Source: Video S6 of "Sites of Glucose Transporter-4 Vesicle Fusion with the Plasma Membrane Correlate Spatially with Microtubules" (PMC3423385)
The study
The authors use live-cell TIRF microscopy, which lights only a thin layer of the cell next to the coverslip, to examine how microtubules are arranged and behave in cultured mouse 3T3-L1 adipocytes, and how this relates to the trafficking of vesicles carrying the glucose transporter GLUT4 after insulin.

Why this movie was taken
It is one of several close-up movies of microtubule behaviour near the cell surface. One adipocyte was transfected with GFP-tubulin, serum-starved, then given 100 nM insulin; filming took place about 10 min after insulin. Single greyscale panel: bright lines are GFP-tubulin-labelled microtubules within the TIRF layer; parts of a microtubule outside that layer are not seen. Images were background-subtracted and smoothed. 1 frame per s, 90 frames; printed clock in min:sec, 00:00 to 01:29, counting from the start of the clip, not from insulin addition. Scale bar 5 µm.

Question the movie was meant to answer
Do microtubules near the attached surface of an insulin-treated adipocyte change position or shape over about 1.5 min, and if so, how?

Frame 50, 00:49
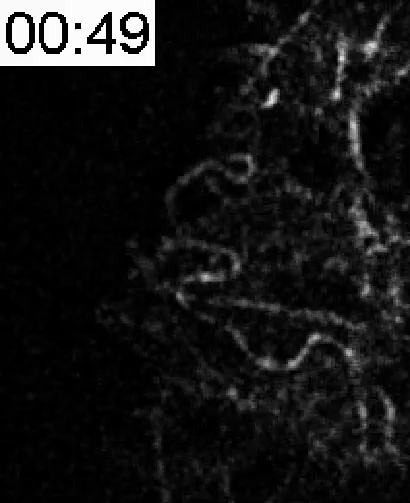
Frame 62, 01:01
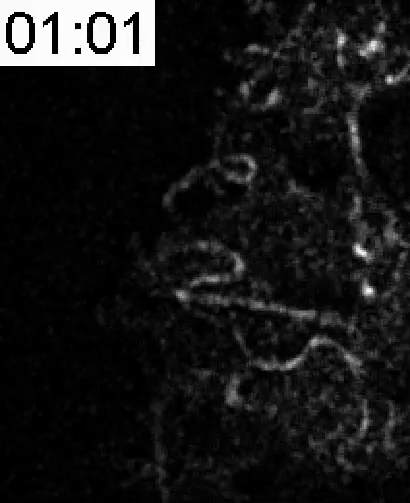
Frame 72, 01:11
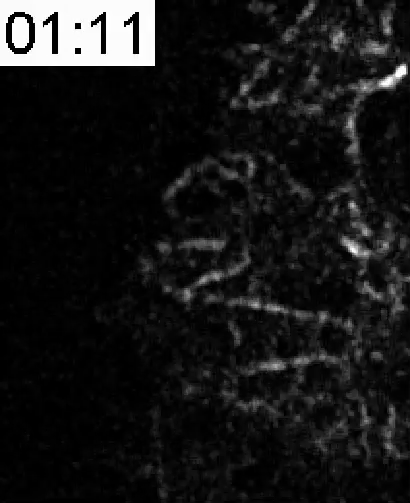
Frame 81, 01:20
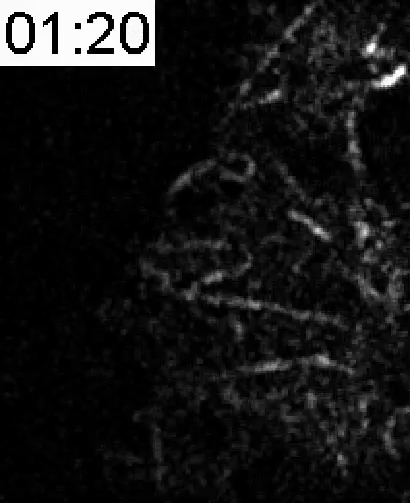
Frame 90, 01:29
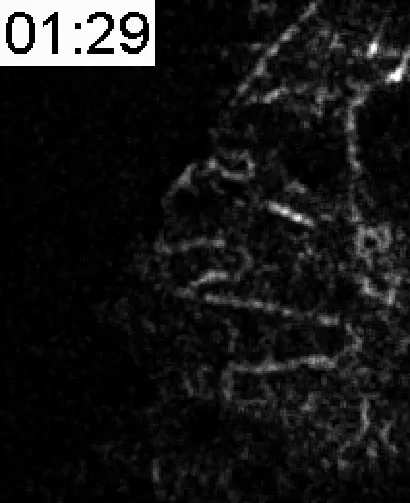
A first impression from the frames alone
A bright point lengthens into a bar, waits, then leaves as a short moving microtubule. Seen: two bright points appear by about 01:01. The upper one lengthens into a bar by about 01:04 and holds, and from about 01:13 a short bright microtubule moves out of that place, leaving darkness behind it. The lower point lies roughly on the backward extension of the first sliding segment's axis, as judged by eye. Inference: these spots may be release sites where microtubules are severed, nucleated away from the centrosome or uncaged before motors move them. A filament tilting up from deeper in the cell before sliding along the membrane would look the same.

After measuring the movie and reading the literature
A microtubule stalls, then darts free
In one event in one insulin-treated fat cell, a microtubule about 2 micrometres long poked slowly out of a bright patch, nearly stopped for ten seconds, then slid away in a burst of about half a micrometre per second; what held and then moved it was not tested.

The cause of this event cannot be settled here: the movie has no depth information, no motor block and no marker for cutting or nucleation. What can be settled is the motion, and it was seen once. Of the two bright points, one gave off a segment.

A short microtubule does leave the upper point. The kymographs show it, and drift, splices and saturation do not explain it. Three details of the first account change. The upper point is an old network node that brightens from about frame 57. The lower point is just as old and released nothing that I saw. The earlier sliding segment's axis misses the lower point by 0.45 µm and the upper by 0.93 µm, so a shared release site is unsupported.

The front emerges at 0.11 µm/s, nearly stalls for ten seconds, bursts at about 0.5 µm/s, slows, and speeds up again. The rear clears the node two to three seconds after the front jumps. The free segment is about 2.2 µm long at first, shortens slightly, then stays near 2 µm while it travels. Early profile shifts agree with sliding, but a late test of the interior pattern went the other way and was weak.

I infer, at about 65%, that an existing filament was drawn out by a motor. The burst is faster than usual growth, and growth cannot move the rear end. Against this, the jump in signal is doubled only relative to one dim frame and 1.5-fold relative to frame 71, so depth changes may contribute. The hidden part may be only about half a micrometre. My rear-edge measure before release was limited by the window. Cutting at the node, or nucleation during the slow first phase, remain possible.

None of the five other movies opened showed the whole sequence. Three are too slow to show it, and the two fast ones were sampled, not read in full.

The source paper already says that straight segments glide in this video, that some microtubules look threaded through fixed points, and that a motor, possibly kinesin-1, is likely. Figures 3 and 4 do not show this movie. Kinesin-driven sliding after glucose has been tested directly in beta cells. What is left is one timed example of a known behaviour.

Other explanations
(1) Severing or breakage at the node just before the burst: about 15%. Fits stall, sudden release and a free rear; no gap or marker seen; a stuck filament coming loose looks the same. Untestable here. (2) Nucleation and growth at the node, then release: about 9%. Fits the slow first phase; the front's 0.5 µm/s burst is too fast for usual growth. Untestable for the first micrometre. (3) Tilt or vertical dipping as the main cause: about 8%. Fits point-to-bar lengthening and the signal changes (free-segment signal varies from about 2600 to 5750 after f78); does not by itself explain outward travel of both ends. (4) Uncoiling of the ring: about 3%. Ring signal persists. (5) Noise, drift, splice, saturation: excluded for bar and glide. Caution for the point alone: 27 sites had 5-frame brightenings above threshold 45; this list includes the event itself and the earlier segment, and the sites were not tracked one by one, so no release rate can be drawn from it. One crossing in S7 brightened and faded with no free segment seen in its 10 s frames.

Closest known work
Nearest opened: PMC3423385 (source; text passages and two figures): same movie; reports gliding straight segments, threading, z-motion and a candidate kinesin motor. Left as new: the timed point-bar-stall-burst sequence and its speeds, one event. PMC12582565 (passages opened): glucose-stimulated KIF5B-driven microtubule sliding in MIN6 beta cells, with bleaching and SunTag lattice marks; same kind of motion after a metabolic stimulus, but a different cell and with the molecular tests that are missing here. PMC10171867 (passages opened): GLUT4 at microtubule intersections previously identified as nucleation sites in muscle; makes a nucleating node conceivable; the passages read do not show release or sliding. PMC4739764 (abstract only): kinesin-1 sliding and cortical dynein in Drosophila neurons. Ten searches of titles and abstracts returned no match to this exact sequence; that does not prove absence.

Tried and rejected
Shared origin of the two sliding segments: axis misses by 0.45 and 0.93 µm. Ring uncoiling: ring signal not lost. Interior-pattern tracking at f85-90: inconclusive and opposite in sign. Drift, splice, saturation: not responsible. Repeats in other movies: none in sampled frames. First segment's burst: visible at the lowest threshold (front 2.25 to 0.85 µm, f17-20) but lost at the highest because it fades.

